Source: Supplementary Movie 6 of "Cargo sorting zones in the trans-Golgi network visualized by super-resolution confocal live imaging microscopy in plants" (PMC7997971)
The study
The authors image fluorescently tagged proteins of the trans-Golgi network (TGN), the compartment that sorts cargo leaving the Golgi, in living Arabidopsis thaliana roots. They use SCLIM, a fast, high-resolution spinning-disk confocal system, to follow where these proteins sit and how they behave over time.

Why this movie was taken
It follows clathrin, the coat protein of clathrin-coated vesicles, together with the TGN. An epidermal cell of the root elongation zone in a transgenic seedling (7 days after germination) expresses GFP-SYP61 (green, a SNARE used as TGN marker) and CLC2-mKO (magenta, clathrin light chain 2); overlap looks whitish. No drug treatment is mentioned. Single panel, 3D reconstruction from deconvolved z-stacks, with X/Y/Z axes at lower left. The printed clock runs from 0.0 to 259.6 s over about 60 frames, about 4.4 s apart. Scale bar 1 µm. A white arrowhead in the first frame marks one green structure; the movie caption does not explain it.

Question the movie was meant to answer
How do the clathrin signal and the TGN marker behave relative to each other over time, in position and in brightness?

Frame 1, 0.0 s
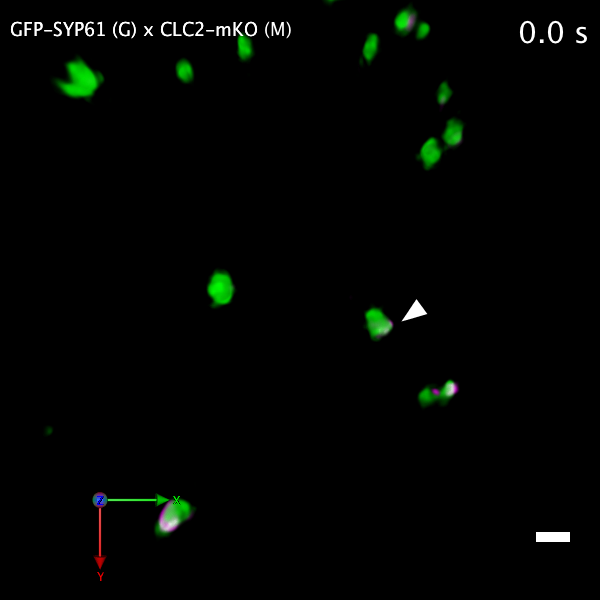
The trans-Golgi network in this root epidermal cell is scattered as a dozen or so separate bodies, mostly 0.5 to 1 µm across, each marked by the SNARE GFP-SYP61. In plants the TGN receives cargo from the Golgi, doubles as an early endosome, and sorts proteins toward the plasma membrane or vacuole. Clathrin, followed here through its light chain CLC2-mKO, is known to be recruited from the cytosol by adaptors such as AP-1, to assemble into a coat on budding membrane, and to come off once a vesicle has formed. Filming both proteins asks whether clathrin is a constant feature of each TGN or comes and goes, and whether SYP61 changes with it.

At the start, the TGNs differ in their clathrin load. Several carry SYP61 with little or no detectable CLC2, whereas the large one near the axes has a strong clathrin patch along one side, and one of a neighbouring pair has a bright cap, with a small clathrin spot between the two. The arrowed TGN has only a weak clathrin zone on one edge. Clathrin thus occupies restricted domains, probably sites of vesicle formation. The differences could reflect different stages of one process or stable TGN types; a single frame cannot tell.

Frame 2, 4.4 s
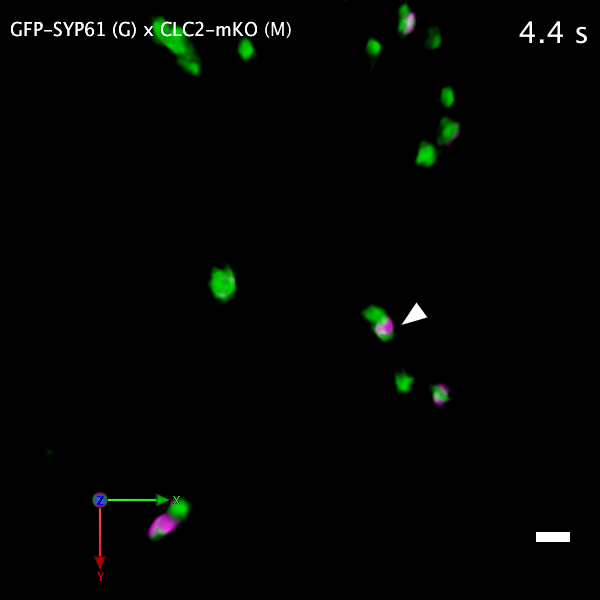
Clathrin appears to be accumulating on some TGNs within seconds while the SYP61 membrane persists. On the arrowed TGN, the weak CLC2 edge has become a compact, strong patch with SYP61 on either side. The large TGN near the axes is now split more clearly into a clathrin-rich half and a SYP61-rich end. Recruitment of cytosolic clathrin onto adaptor-bearing domains could act this fast, but these bodies also turn, which could bring an existing patch into view; one interval cannot separate the two. The response is not uniform: the isolated central TGN gains only faint clathrin traces, and several others still show none.

The lower pair has moved apart, with clathrin staying on one partner, now at two edges, so these are probably separate TGNs. Near the top, the large SYP61 body has apparently moved about 3 µm to lie against or overlap a smaller one, probably by actin–myosin transport; fusion is not shown.

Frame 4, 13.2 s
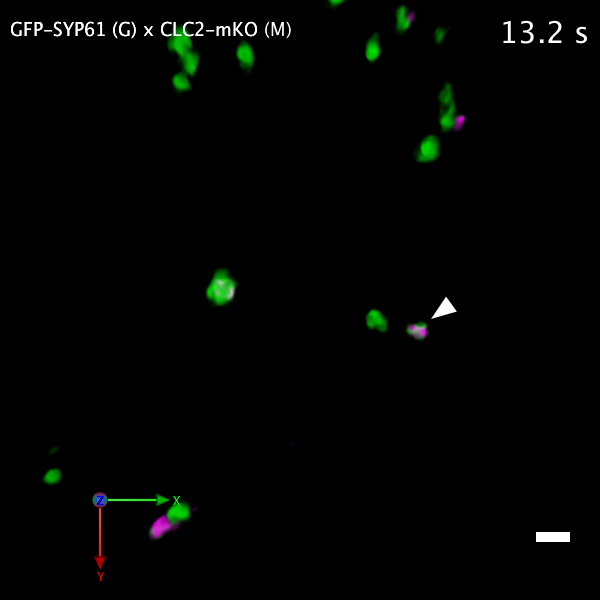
The clathrin-bearing part of the arrowed TGN separates from the rest. The elongated body resolves into two that barely touch, and by 13.2 s their centres lie about 1.3 µm apart. The remaining piece hardly moves, shows no detectable CLC2 and keeps only about a third of the SYP61 signal that the whole body had at 0.0 s. The piece that leaves carries nearly all the clathrin and a similar share of SYP61. At roughly 0.5–0.6 µm it is too big for one clathrin-coated vesicle. Plant TGNs are known to release a clathrin- and SYP61-bearing compartment, the Golgi-independent TGN, from the TGN that stays on the Golgi (PMC9402974), and this is the likeliest reading, although no Golgi marker is present. Two TGNs that had only been touching would look similar.

Clathrin also strengthens on one side of the isolated central TGN, which supports local recruitment, although rotation could contribute. Elsewhere a compact CLC2 spot with little SYP61 now sits beside a TGN. Both members of the lower pair are gone, the clathrin-rich one last; leaving the imaged volume or dispersing are both possible.

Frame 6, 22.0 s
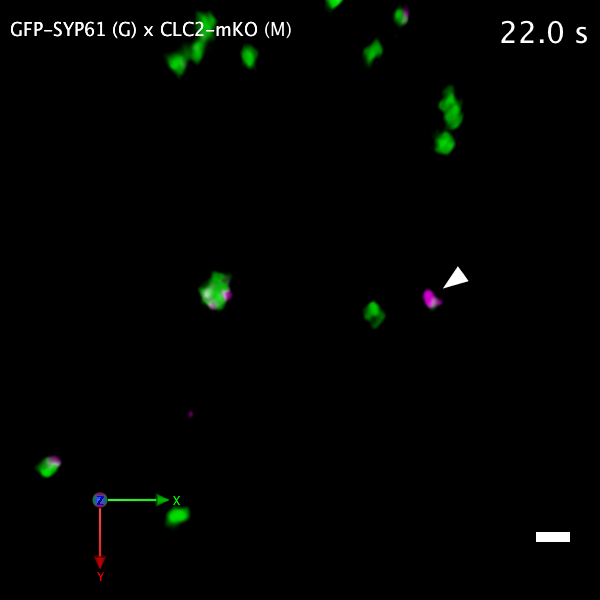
The clathrin-bearing piece of the arrowed TGN loses most of its SYP61 while keeping its coat. At 13.2 s SYP61 and CLC2 were intermixed in it; by 17.6 s CLC2 dominates and SYP61 has dropped to about a fifth, and at 22.0 s only a small overlapping edge remains. Its centre lies about 2.1 µm, then 1.7 µm, from the SYP61-rich remnant, which still lacks detectable clathrin. SYP61 may be retrieved or diluted as this compartment becomes a clathrin-rich carrier or vesicle cluster, although turning could exaggerate the change.

The large TGN near the axes goes through a similar sequence. Its clathrin half rounds up and parts from the SYP61 half at 17.6 s, with a dim CLC2 tail extending about 0.7 µm from it, and both are gone at 22.0 s while a smaller SYP61 body stays. The tail suggests that the piece is breaking into vesicles or being drawn away; coat loss or departure from the imaged volume could complete the disappearance. The compact CLC2 spot beside the upper TGN also fades over both intervals.

Meanwhile, a previously clathrin-poor TGN gains a CLC2 cap, and the central TGN now carries several discrete edge patches, consistent with unsynchronised recruitment.

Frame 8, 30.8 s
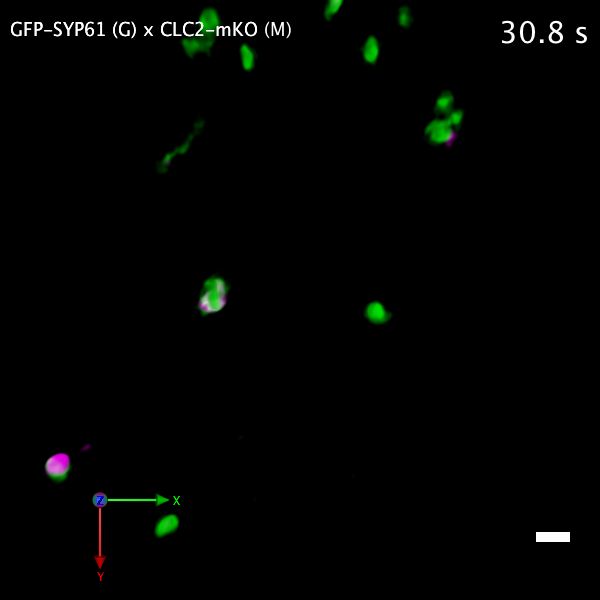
The TGN at the lower left gives the clearest case so far of clathrin building up as SYP61 recedes. The small CLC2 cap it carried at 22.0 s covers about half the body by 26.4 s and most of it by 30.8 s, leaving SYP61 as a thin crescent on the opposite side. The clathrin area grows several-fold over two successive intervals, so continued coat recruitment is likelier than turning alone, though a coat facing the viewer could hide SYP61 behind it.

The arrowed clathrin-rich piece is gone by 26.4 s. Its SYP61 edge vanished too, so uncoating alone does not explain the loss; it probably dispersed into small vesicles or left the volume. Its SYP61 remnant persists, still without detectable clathrin.

On the central TGN, the patches join into a broader zone and then rearrange. A clathrin spot appears beside the upper-right cluster and shrinks, while a small TGN near the top loses its clathrin edge. A 2 µm SYP61 strand at 30.8 s may be a tubule or a TGN smeared by rapid movement.

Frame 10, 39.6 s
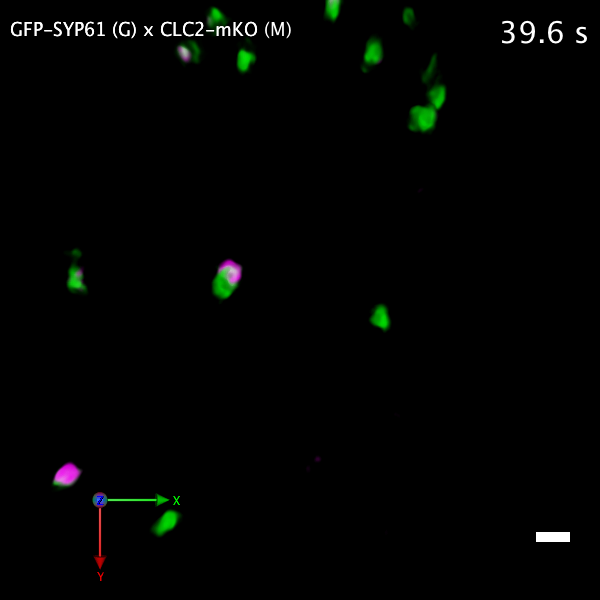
The clathrin on the central TGN gathers into one domain. Bands that crossed the body at 30.8 s give way by 35.2 s to a strong CLC2 cap at one pole, with SYP61 mostly at the other. By 39.6 s the cap is smaller and surrounds a centre where both markers overlap. Recruitment and merging of coated zones could concentrate clathrin this way, although turning probably contributes.

The lower-left TGN goes further: SYP61 shrinks to a sliver while CLC2 stays strong, so clathrin outlasts most of the detectable SYP61. Near the top left, another TGN progresses from faint CLC2 traces to a distinct patch beside SYP61. The clathrin spot at the upper-right cluster lengthens, then disappears by 39.6 s, while SYP61 persists there.

The earlier strand was probably a TGN smeared by transport: a compact body lies about 4 µm farther along its path at 35.2 s, implying roughly 0.9 µm/s, plausible for myosin, then moves only about 1 µm.

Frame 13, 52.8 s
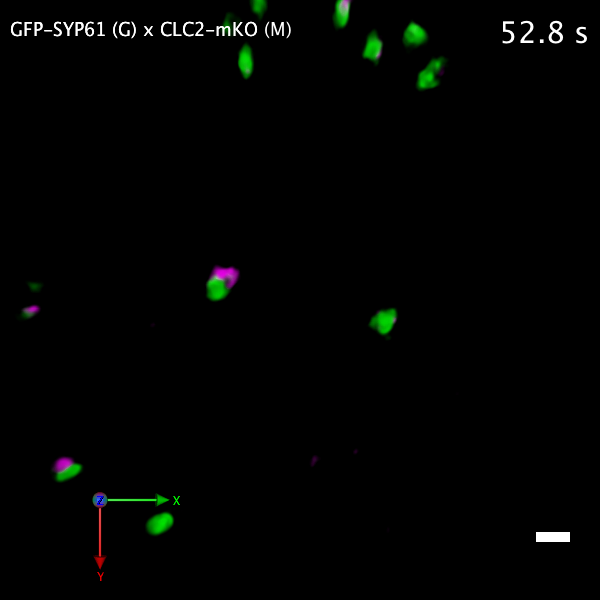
The clathrin domain on the central TGN is separating from the SYP61 membrane. The overlap seen at 39.6 s narrows over the next two intervals, and by 48.4 s CLC2 and SYP61 form two lobes joined at a small shared zone. At 52.8 s the clathrin lobe is irregular and indented but still attached, while SYP61 is compact and its total signal has fallen by about a third since 39.6 s. Progressive sorting of coated membrane away from SYP61 would explain this, and it resembles the arrowed TGN before its pieces parted.

The lower-left TGN corrects my earlier reading: SYP61 occupies a broad half again by 52.8 s as the CLC2 zone becomes smaller and dimmer, so SYP61 was probably partly hidden behind the coat rather than lost. Some uncoating may contribute. The arrowed TGN's SYP61 remnant, bare since 13.2 s, shows a first faint CLC2 edge at 52.8 s.

Elsewhere, the left-hand TGN moves about 1.6 µm and ends with a small, distinct clathrin patch. The clathrin-rich TGN near the top left becomes CLC2-dominated, shrinks and disappears, whereas the upper-right TGNs separate and rearrange with little clathrin.

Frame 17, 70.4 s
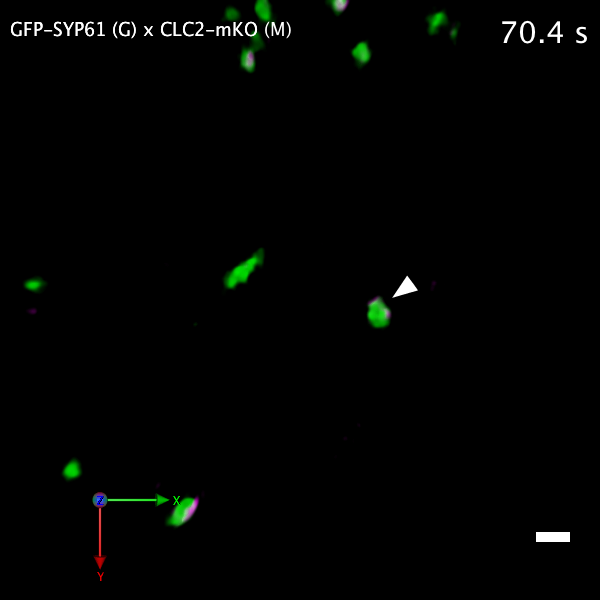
Clathrin leaves two TGNs while their SYP61 membrane persists, so losing the coat does not mean losing the TGN. On the central TGN, the broad CLC2 lobe shrinks to a narrow stub by 57.2 s and is gone by 61.6 s; the SYP61 body then stretches to about 1.6 µm. The lower-left TGN loses its clathrin on the same schedule. Uncoating, or release of coated membrane that disperses, would explain both; no departing piece is visible. On the left, SYP61 in the small clathrin-bearing body fades first and its CLC2 spot dims afterwards, while a nearby SYP61 body without clathrin remains.

Other TGNs gain clathrin, which argues against general bleaching. The newly arrowed TGN is the SYP61 remnant of the original one: it has moved less than 0.4 µm between frames, with no other TGN near it. It goes from faint edge traces to a stripe at 66.0 s and two small patches at 70.4 s, so a TGN that lost its clathrin zone can recruit another. Its SYP61 signal has also recovered to nearly three times that at 13.2 s, probably through membrane supply from the Golgi or endocytosis. The TGN near the axes acquires a CLC2 band along one side, mostly in the last interval, although turning may contribute.

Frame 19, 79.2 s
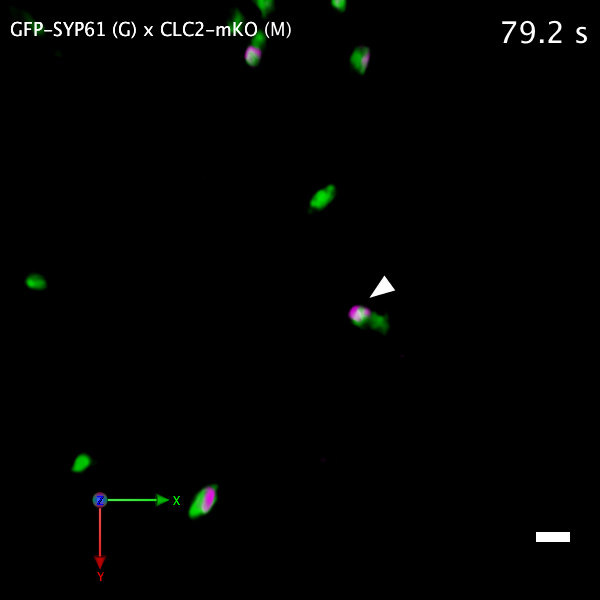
The arrowed TGN is concentrating clathrin at one end and dividing into two zones again. Its small CLC2 edge patches brighten into two spots at one end as the body lengthens by 74.8 s. By 79.2 s they form a strong cap overlapping SYP61, while the other lobe has dimmer SYP61, no detectable clathrin and a narrow link to the first. This resembles the stage before the first separation. The body has been followed continuously since then, and no other TGN lies close enough in the plane to have joined it unseen, so the same TGN is probably repeating the cycle. Turning or a neighbour arriving from another depth could still contribute.

Clathrin also builds up on the TGN near the axes, where the band widens into a solid stripe, and on two upper TGNs, though one gain partly recedes by 79.2 s. The central and lower-left TGNs stay clathrin-free, and the isolated CLC2 spot on the left finishes fading.

The central TGN moves about 2.5 µm, then slows and is more compact; its earlier stretching lay along this path, so it probably reflected transport rather than coat loss.

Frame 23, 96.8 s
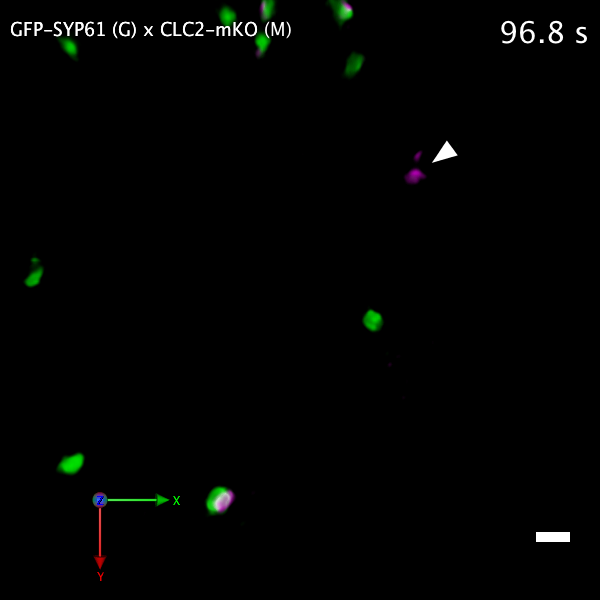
The clathrin-bearing zone of the arrowed TGN sheds nearly all its SYP61 and apparently detaches, repeating the earlier separation. SYP61 overlap shrinks to a speck by 88.0 s while the zone still touches the SYP61 lobe, so sorting precedes release. By 92.4 s a clathrin structure without detectable SYP61 lies about 3.7 µm away, while the SYP61 body stays behind without clathrin, rounds up and holds only about a third of the SYP61 signal of 79.2 s, as after the first release. This is probably the same zone, moving at about 0.85 µm/s on actin–myosin, although the jump falls between frames. It then slows and dims beside a tiny second CLC2 spot, consistent with uncoating or dispersal into vesicles, or with drifting out of the volume.

The central TGN moves in a similar direction and is lost by 92.4 s, suggesting shared transport tracks or streaming.

Clathrin changes elsewhere are unsynchronised: an upper TGN becomes clathrin-dominated by 88.0 s, then retains mainly SYP61; another loses its patch, and two at the top edge gain clathrin. The TGN near the axes keeps its coat, increasingly overlapping SYP61.

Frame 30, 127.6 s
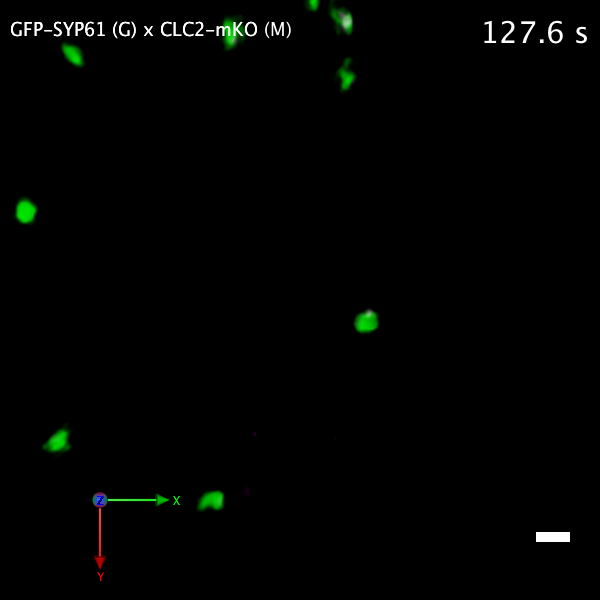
The TGN near the axes completes a second round of clathrin segregation and loss, having lost a clathrin half by 22.0 s; it has drifted less than 0.5 µm between frames, well apart from other TGNs, so it is the same body. Its coat still overlaps SYP61 at 101.2 s. By 110.0 s, CLC2 and SYP61 have resolved into adjoining lobes, so the clathrin domain loses SYP61 before it leaves. The CLC2 lobe then shrinks and dims beside the SYP61 body by 123.2 s, and at 127.6 s only a faint speck lies about 1 µm away. Dimming in place favours uncoating or dispersal into small vesicles over wholesale departure, though drift in depth remains possible. SYP61 persists, at roughly two-thirds of its 101.2 s level, so the TGN survives.

The detached clathrin structure from the arrowed TGN shrinks to a dot by 101.2 s and is gone by 105.6 s. The SYP61 remnant recovers more than twofold in SYP61 signal by 127.6 s and stays almost clathrin-free until a small CLC2 patch appears at one edge in that last frame. The left and lower-left TGNs remain without clear clathrin, so the cycles are not synchronised.

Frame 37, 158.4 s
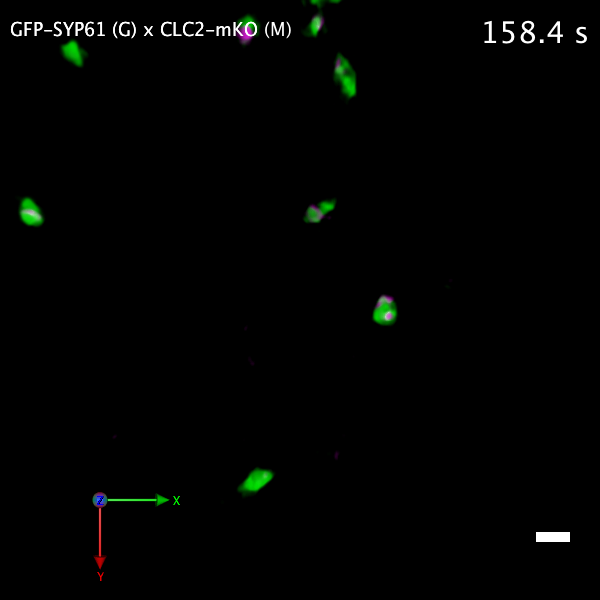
Clathrin is returning to several TGNs that had lost it, but the first coats do not persist. The arrowed TGN's SYP61 remnant has only a faint trace of its 127.6 s edge patch by 132.0 s and almost none at 136.4 s. Lasting recruitment begins as edge traces at 140.8–145.2 s; overlapping patches follow and become a CLC2 cap at one pole plus a separate spot by 158.4 s. This is a third clathrin-bearing phase on the same TGN, and it starts once SYP61 has climbed back to about three times its level after the last release. The left TGN behaves similarly, with an edge spot at 136.4 s that nearly disappears, then traces that build into a band. Brief patches on the TGN near the axes and the lower-left TGN also vanish within one interval, suggesting unstable early coats, although turning could mimic this.

An upper TGN develops a strong clathrin domain beside SYP61. The lower-left TGN leaves its place by 145.2 s, when a stretched SYP61 body lies about 5.6 µm along a path that ends about 9 µm away at 149.6 s. This is probably the same TGN in rapid transport, averaging about 1 µm/s and smeared by motion. One of its lobes gains clathrin edges by 158.4 s.

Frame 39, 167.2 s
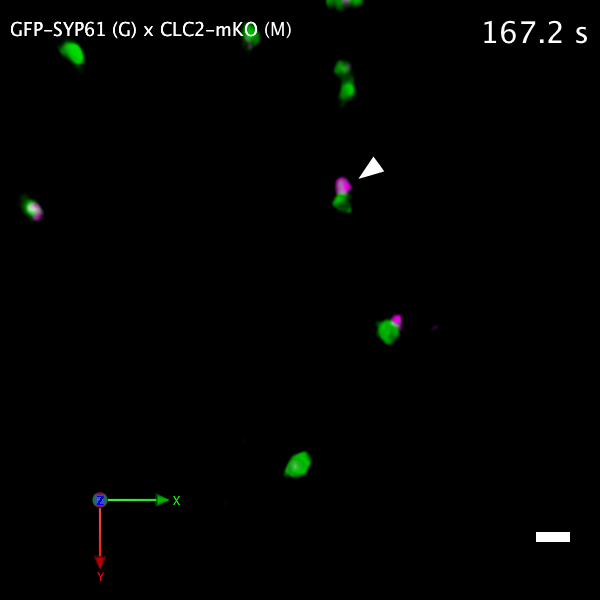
Clathrin segregation is now running in parallel on three TGNs. The arrowhead now marks the two-lobed body rather than the earlier arrowed TGN. Its weak CLC2 edges gather near the lobe junction by 162.8 s, with a small protruding spot. By 167.2 s, CLC2 dominates one lobe about 0.5 µm across, with residual SYP61 overlap, while the attached lobe keeps SYP61 without detectable clathrin. Local recruitment, together with SYP61 exclusion, would explain this, although the body also turns and moves about 0.8 µm.

The earlier arrowed TGN goes further: its cap and spot give way to one polar cap, then a compact, SYP61-poor clathrin bud at the edge. A CLC2 speck about 1.1 µm away could be released vesicles, but no departure is seen. On the left TGN, the clathrin band becomes an end cap still overlapping SYP61, and the body's total SYP61 signal falls by about half.

Meanwhile, the upper TGN loses most of its strong clathrin patch but keeps SYP61, and the TGN near the axes moves about 1.4 µm without clear clathrin, so the phases remain unsynchronised.

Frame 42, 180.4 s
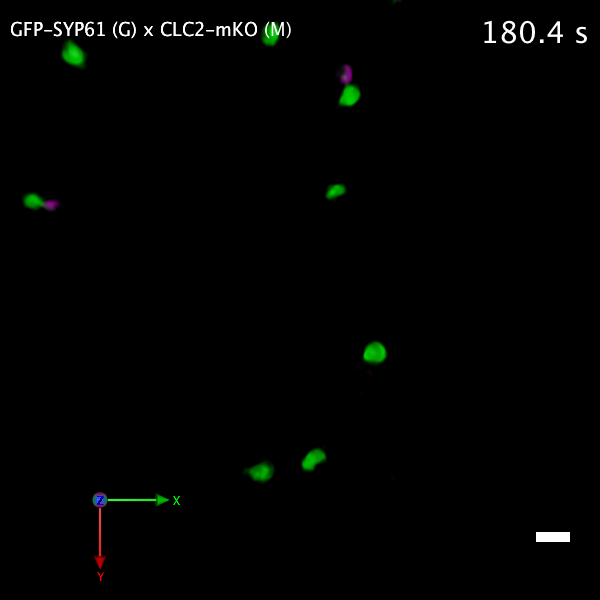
The arrowed TGN now sheds its clathrin domain in small, traceable steps, the clearest such separation so far. By 171.6 s the CLC2 domain, holding only a little SYP61, has just parted from the SYP61 lobe; by 176.0 s it is dimmer, has no detectable SYP61 and lies about 1 µm away. By 180.4 s it is gone, while the SYP61 body remains without clathrin. This short, slow drift and dimming favour uncoating or dispersal into vesicles over rapid transport, though exit in depth remains possible.

The earlier arrowed TGN also loses its clathrin bud, which dims and shifts around its edge first, probably as the body turns. Its SYP61 signal hardly changes, unlike after its first two releases, so losing a small bud apparently costs little SYP61 membrane. Meanwhile, the left TGN's clathrin cap resolves into a dim lobe on a narrow link, and one lobe of the upper TGN becomes CLC2-dominated as its SYP61 fades.

The TGN near the axes elongates and resolves into two SYP61 bodies about 1.6 µm apart, neither with clear clathrin. It may have divided without a visible coat, or two overlapping TGNs may have separated.

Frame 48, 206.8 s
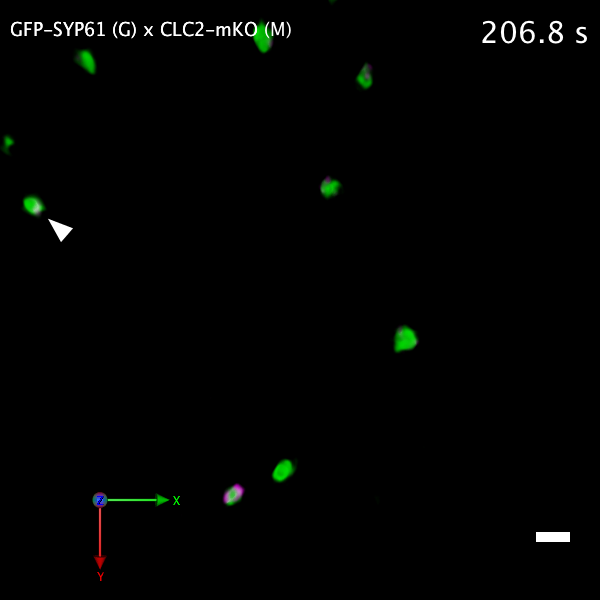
Clathrin now returns quickly to TGNs that have just lost it. On the left TGN, the CLC2 lobe shrinks to a small spot beside SYP61 by 184.8 s and is gone by 193.6 s. The SYP61 body then stays bare for about 13 s, until an overlapping CLC2 zone appears at one edge at 206.8 s, where the arrowhead points. This body barely moves, so loss and renewed recruitment can be followed on what is very likely the same TGN.

The upper TGN sheds its clathrin lobe too, regains a cap at 198.0–202.4 s, then keeps only traces, so this coat is short-lived.

Of the two SYP61 bodies near the axes, one loses an edge spot seen at 184.8 s, then gains strong, overlapping CLC2 between 193.6 and 198.0 s. By 206.8 s, CLC2 is concentrated at its rim and ends around a SYP61-rich centre. The other shows only a transient edge spot, so coat timing appears to be set locally, probably by adaptor recruitment.

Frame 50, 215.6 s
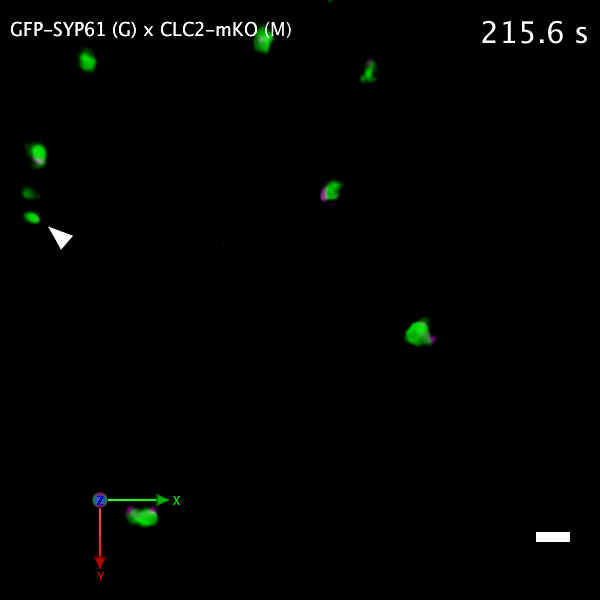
Clathrin domains turn over within seconds as TGNs meet, move and possibly divide. Near the axes, the clathrin-rimmed TGN and its bare neighbour come together by 211.2 s, with CLC2 concentrated in one strong end lobe next to SYP61. By 215.6 s what is probably the same assembly lies about 2.7 µm away, consistent with actin–myosin transport at roughly 0.6 µm/s. SYP61 now forms one elongated body with only two small CLC2 edge patches, so the lobe was uncoated, released or turned out of view; contact does not prove fusion.

The arrowed left TGN loses most of its new clathrin zone, leaving a trace at one tip at 211.2 s and no clear patch at 215.6 s. Two smaller SYP61 bodies then occupy its area, suggesting division, but a second TGN has moved in alongside, so identities are uncertain.

Elsewhere, the large isolated TGN goes from overlapping CLC2 to a small protruding spot. It is the TGN arrowed at the start, followed without a break, now with more SYP61 than at any earlier time and entering a fourth clathrin-bearing phase. The TGN above it gains a distinct side patch, consistent with local recruitment, although turning could contribute.

